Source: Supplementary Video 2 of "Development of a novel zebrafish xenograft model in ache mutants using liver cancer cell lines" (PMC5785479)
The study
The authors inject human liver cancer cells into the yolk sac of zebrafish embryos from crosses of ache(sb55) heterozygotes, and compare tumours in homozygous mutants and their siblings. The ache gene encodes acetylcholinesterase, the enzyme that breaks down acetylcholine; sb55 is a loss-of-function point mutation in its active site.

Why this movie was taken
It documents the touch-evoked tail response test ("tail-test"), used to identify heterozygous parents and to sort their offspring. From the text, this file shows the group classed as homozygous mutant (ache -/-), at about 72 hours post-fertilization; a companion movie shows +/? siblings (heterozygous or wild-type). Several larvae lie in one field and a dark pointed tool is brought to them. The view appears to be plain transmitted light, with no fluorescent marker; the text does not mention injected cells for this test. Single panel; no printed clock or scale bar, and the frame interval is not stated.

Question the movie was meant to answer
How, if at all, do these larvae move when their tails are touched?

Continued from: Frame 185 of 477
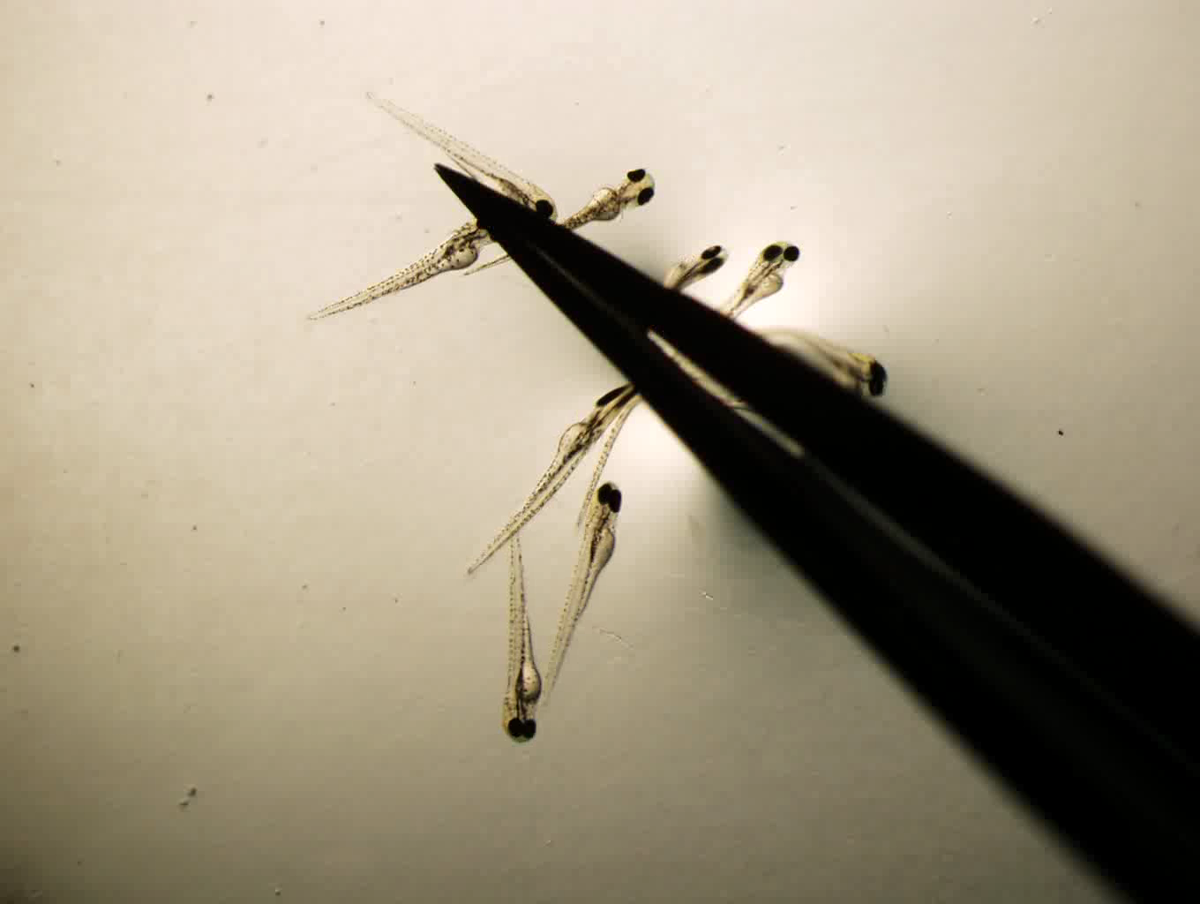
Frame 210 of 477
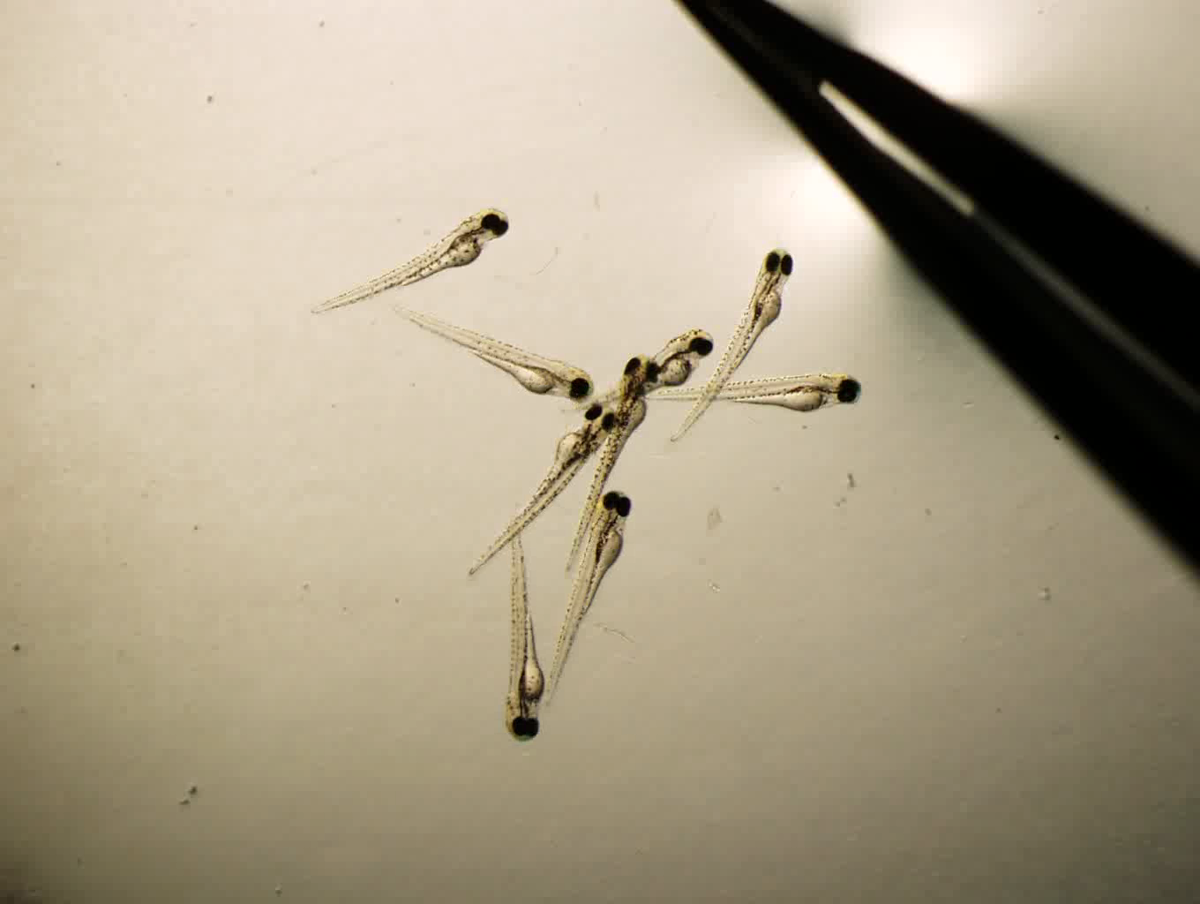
The larvae remaining in view still do not turn touch into swimming, and the arched larva now gives a clearer answer. Freed from the shaft, the rightmost animal lies straight with its head close to where it was. Its bend was therefore probably imposed by pressure; a one-sided contraction that relaxed remains possible, but no swimming followed.

One of the upper larvae curves and blurs with the tip at its head, ends up about a body length closer to the group, then lies straight on its side. The larva beside the cluster is carried some half a body length with the tool's stroke, then drifts back slightly as the forceps leave, as dragged water would do.

The uppermost larva leaves the field in a gap between two recorded images, just after the forceps had lain across it. Paired dark spots, almost certainly its eyes, then sit at the field's upper edge and barely shift from image to image. An animal that stops there was more likely pushed than swimming, although its start is unseen and a brief contraction cannot be excluded. The lower larvae hardly move.

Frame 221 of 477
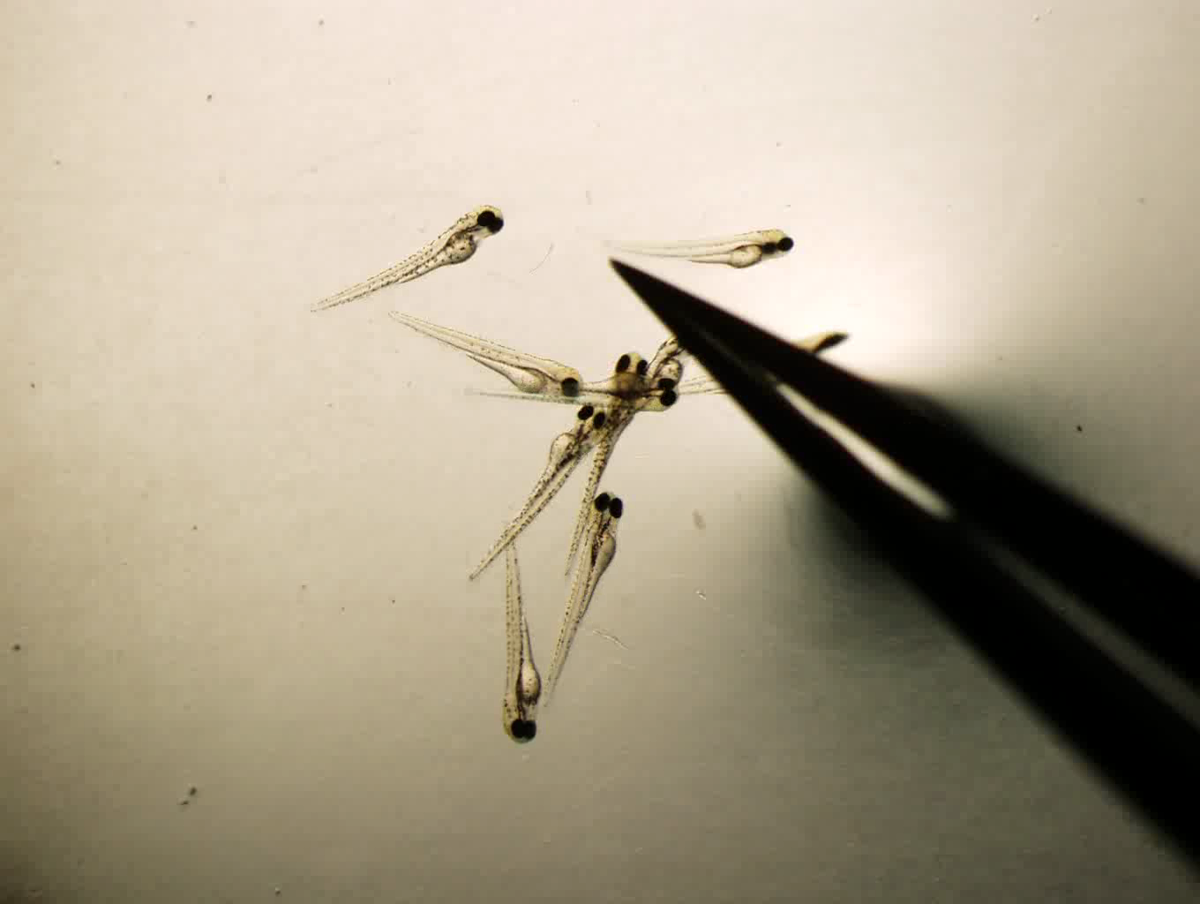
The larvae still do not escape, and the clearest test is contact at the head. The forceps' edge meets the rightmost larva's snout, and in both images that record this contact the trunk stays nearly straight, with no C-shaped bend or tail beat. If it is truly touching, silence here again favours a defect shared by head and tail touch pathways, though a twitch between those images would be missed. Only when the shaft sweeps over it does the head tilt up, so that bend is probably imposed.

As the tip sweeps past, the upper right larva swings its tail through some 60 degrees around a nearly fixed head and rolls toward its side, most simply explained by drag.

All ten animals are again in view: a larva now lies across the cluster, probably the missing one. Its arrival was not captured, but it follows the forceps' return from the field's edge, so being carried is likelier than swimming. It then only pivots slowly as it settles. The lower larvae stay still.

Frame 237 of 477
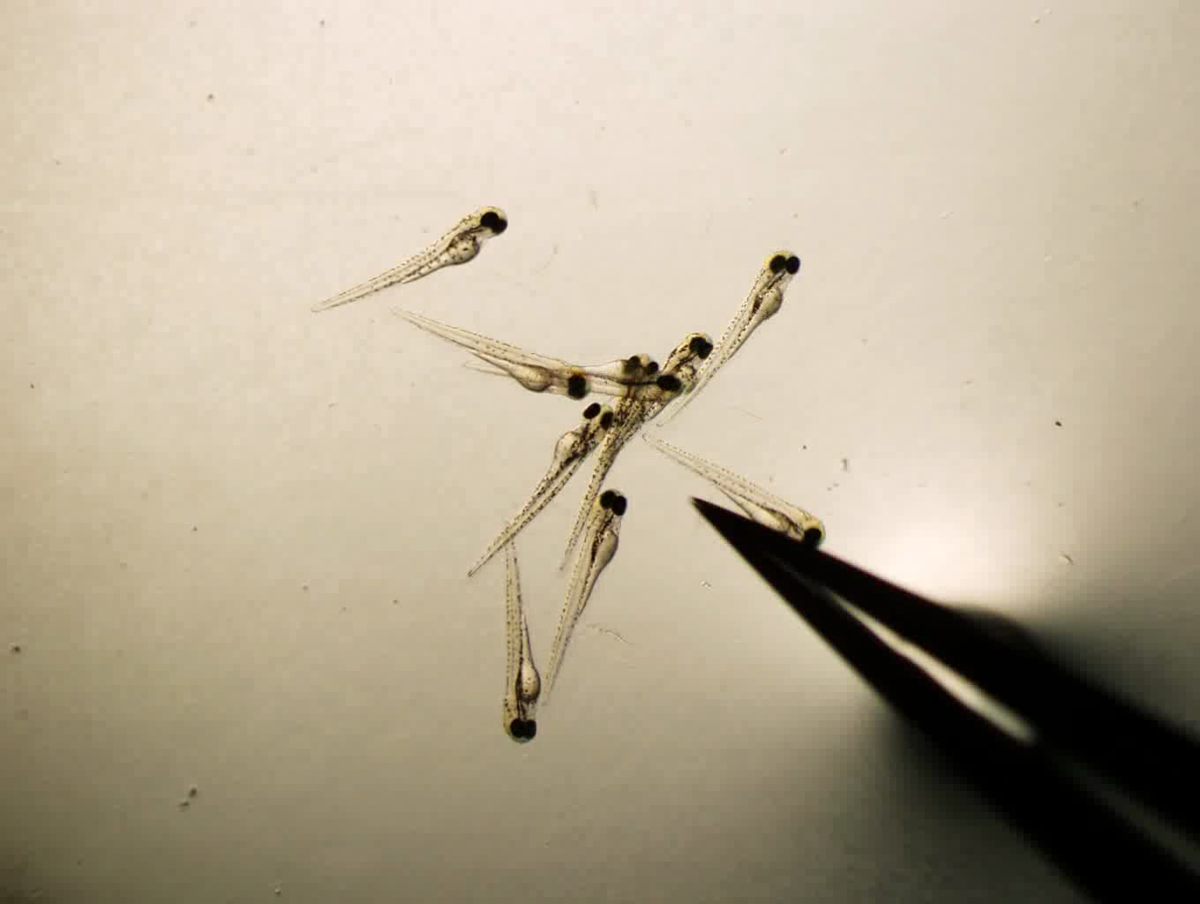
The larvae still do not turn touch into swimming, and reversing the tool's path gives a useful control for drag. As the forceps come back down, the upper right larva swings its tail through about 60 degrees toward the cluster, its head nearly fixed, then holds that angle with a straight trunk. A tail that follows the tool in both directions is more simply dragged than driven by its own muscle.

Once the shaft clears it, the rightmost larva lies straight, supporting an imposed head tilt. The forceps then return to its head; it barely reacts while the tip overlies it, then is carried down with the stroke. Its head travels close to a body length and its axis turns some 40 degrees, but the trunk stays nearly straight, without evident tail beats. It still rests against the shaft, so a response after release cannot yet be judged.

The left and lower larvae stay in place, showing no spontaneous swimming.

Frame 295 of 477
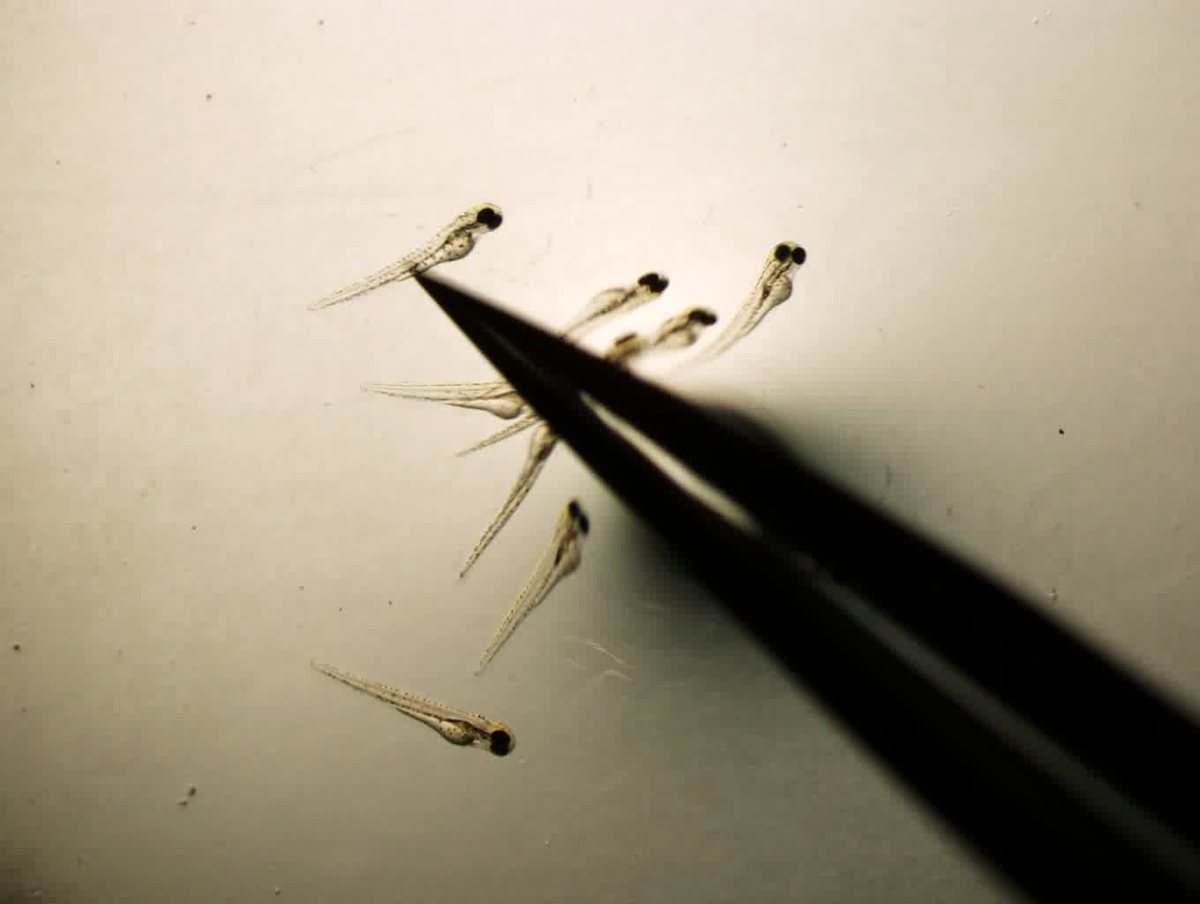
The larvae still do not escape, and the rightmost one now supplies the missing test after release. Once the shaft clears its head, it lies straight and holds its position until the forceps cover it again. The push left no delayed bend or swim, so its earlier travel was most likely passive.

The lowest larva gets a touch close to the intended test. As the tip sweeps past its tail, the tail swings nearly 70 degrees around an almost fixed head, its neighbour's tail turns the same way, and the lowest larva then holds its new angle. Intact touch neurons and muscle would normally follow with alternating contractions; here the trunk yields and stays where it is left.

The lower larva of the cluster is harder to read. Pressed at the tail, it curls into a one-sided hook that is deeper in the next image, after the tip has drawn clear, and then loosens. A similar hook appears later with the tip well away, and is gone in the next separate image. A contraction could do this, but a fast flick and elastic recoil fit too, and the second stroke was not recorded. Neither bend is followed by one to the other side.

The uppermost larva of the cluster is pushed clear by less than half a body length as the tip strokes up beneath it, then stops. The forceps now overlie the upper left larva's trunk, too recently to judge.

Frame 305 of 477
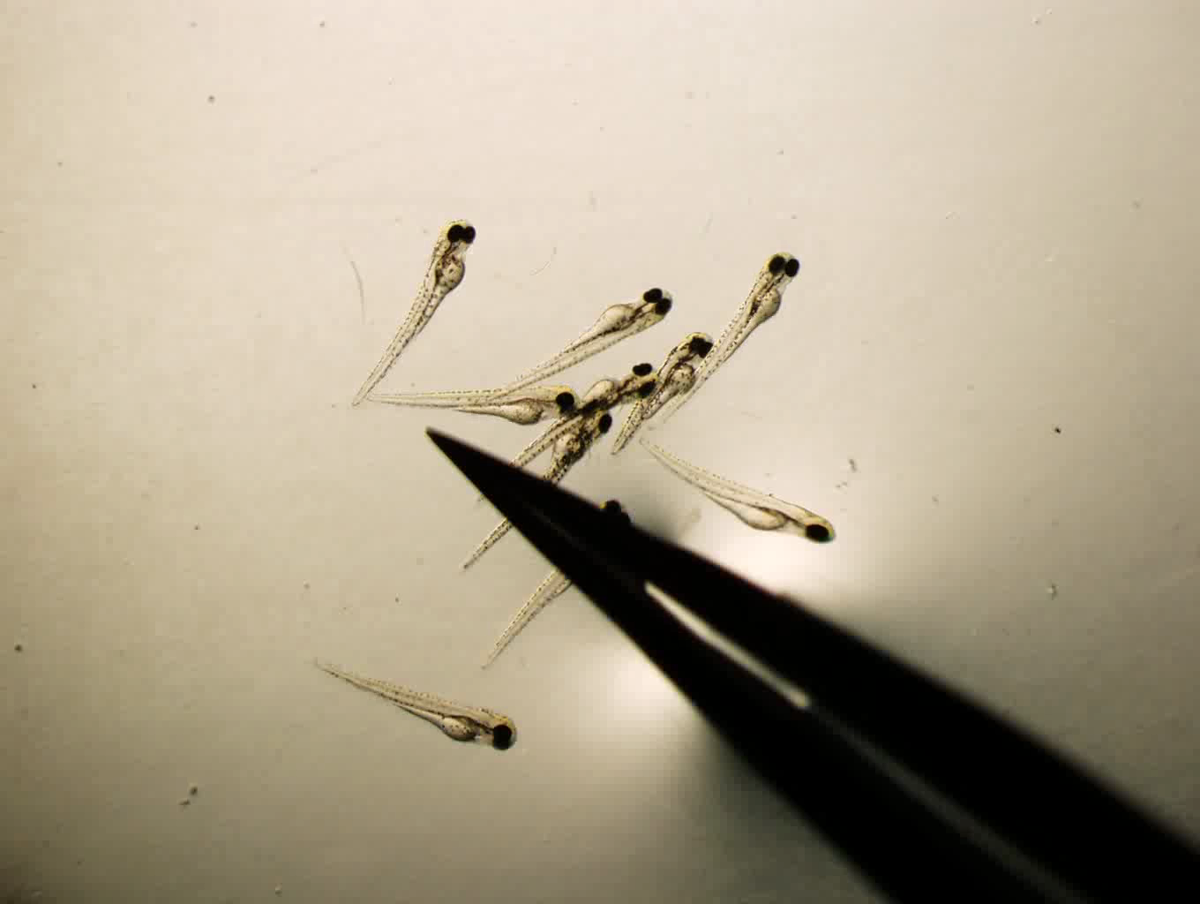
The larvae still do not swim away, and the upper left animal resolves the open trunk contact. As the forceps withdraw, its tail is drawn about 30 degrees after them, while its head shifts only around a seventh of a body length. It rolls until both eyes show, then holds that pose with a straight trunk. A trunk touch would normally trigger a bend and alternating tail beats, so this looks like a body being dragged. A single brief twitch during the fast sweep remains possible.

The rightmost larva reappears with its head against or near the shaft, its trunk bent and its tail lifted out of focus. It keeps that shape while the tool pauses, then flattens onto its side as the shaft moves away. A bend that lasts as long as the probable pressure is more likely imposed than sustained by muscle, although cramp-like tone from lingering acetylcholine cannot be excluded. The lowest larva stays still.

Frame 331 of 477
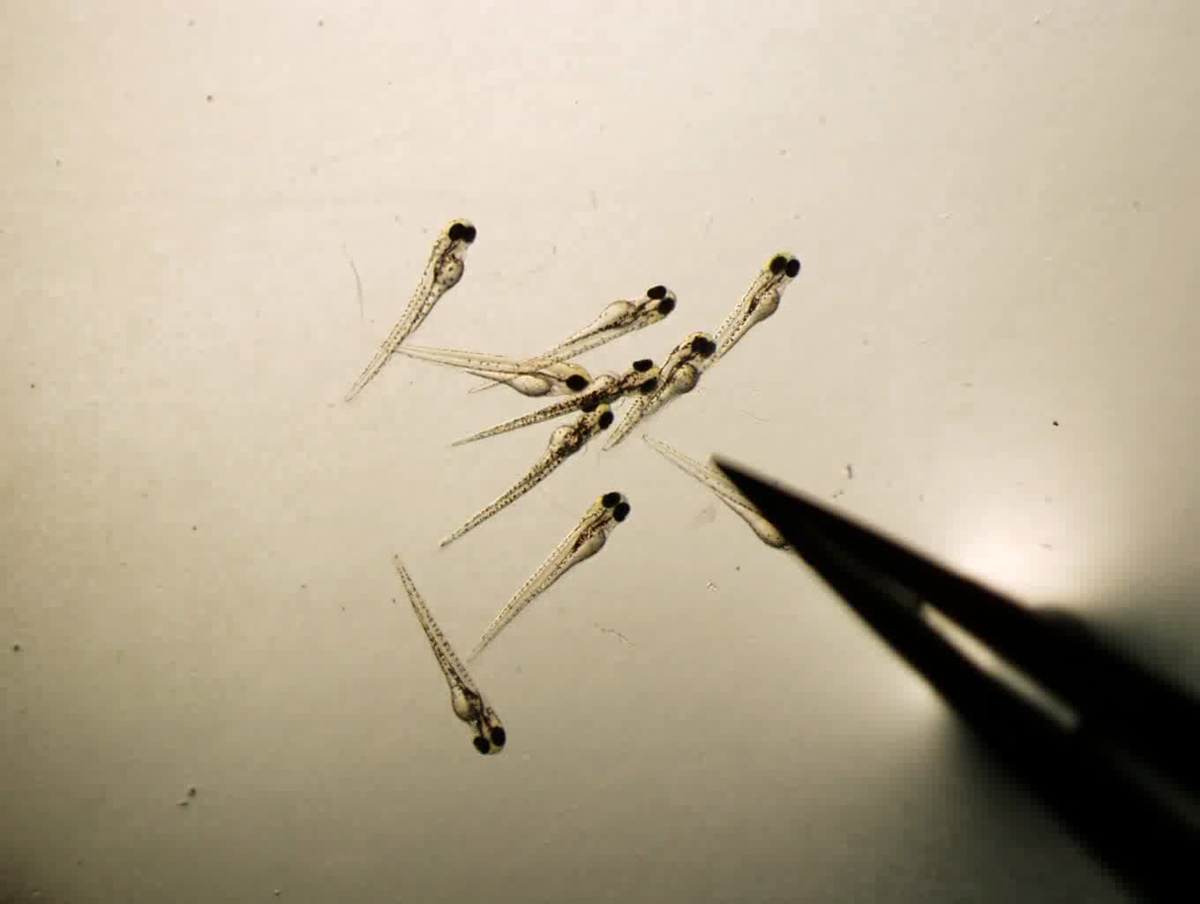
The larvae still do not swim away, and two tail contacts come close to the intended test. The larva lying between the cluster and the lowest one stays put as the tip retreats past its tail. The forceps' return stroke then carries its tail some 30 degrees toward the cluster, its head nearly fixed while it rolls until both eyes show. The tail is soon back near its starting angle. One swing and return could include a weak contraction, but the tool passing back or a slack recoil explains it as well, and no repeated beats follow.

The lowest larva gives the cleaner result. Its tail is drawn upward through about 40 degrees to where the tip sits, and it also rolls belly-down. Once the forceps leave, it keeps that angle with a straight trunk. Working touch neurons and muscle should normally have sent it off.

The cluster ends almost where it was. The shaft now covers the rightmost larva's head and its tip reaches the tail, too recently to judge.

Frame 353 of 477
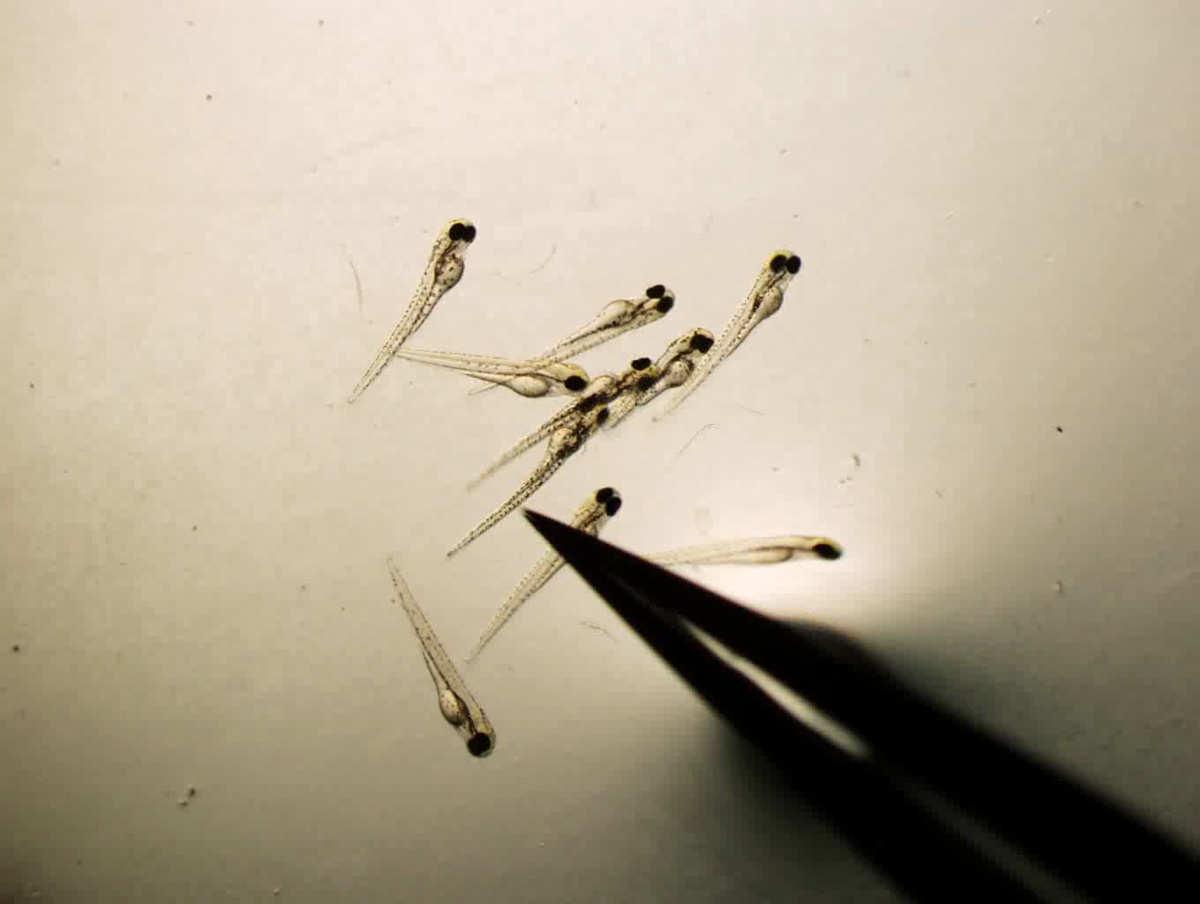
The larvae still do not convert touch into swimming, though one central animal gives a possible weak twitch. When the tip reaches the head end of the cluster's lower larva, its tail blurs toward the tool side, then lies slightly to the other side, while the head barely shifts. A brief contraction could do this, but so could the forceps rocking the head and levering the trunk, and the animal beside it blurs too. No repeated beats follow, so any muscle activity fails to become propulsion.

The rightmost larva resolves the pending tail contact. Its tail swings some 40 degrees down with the retreating tip, then the animal lies straight on its side. When the shaft sweeps over its head again, it emerges almost where it was, so neither contact launched it.

The upper right larva's tail follows the tool toward the cluster and swings back as it leaves, which again fits drag. The lowest larva rolls onto its side and stays there. The tip now overlies the trunk of the larva between the cluster and the lowest one, too recently to judge.

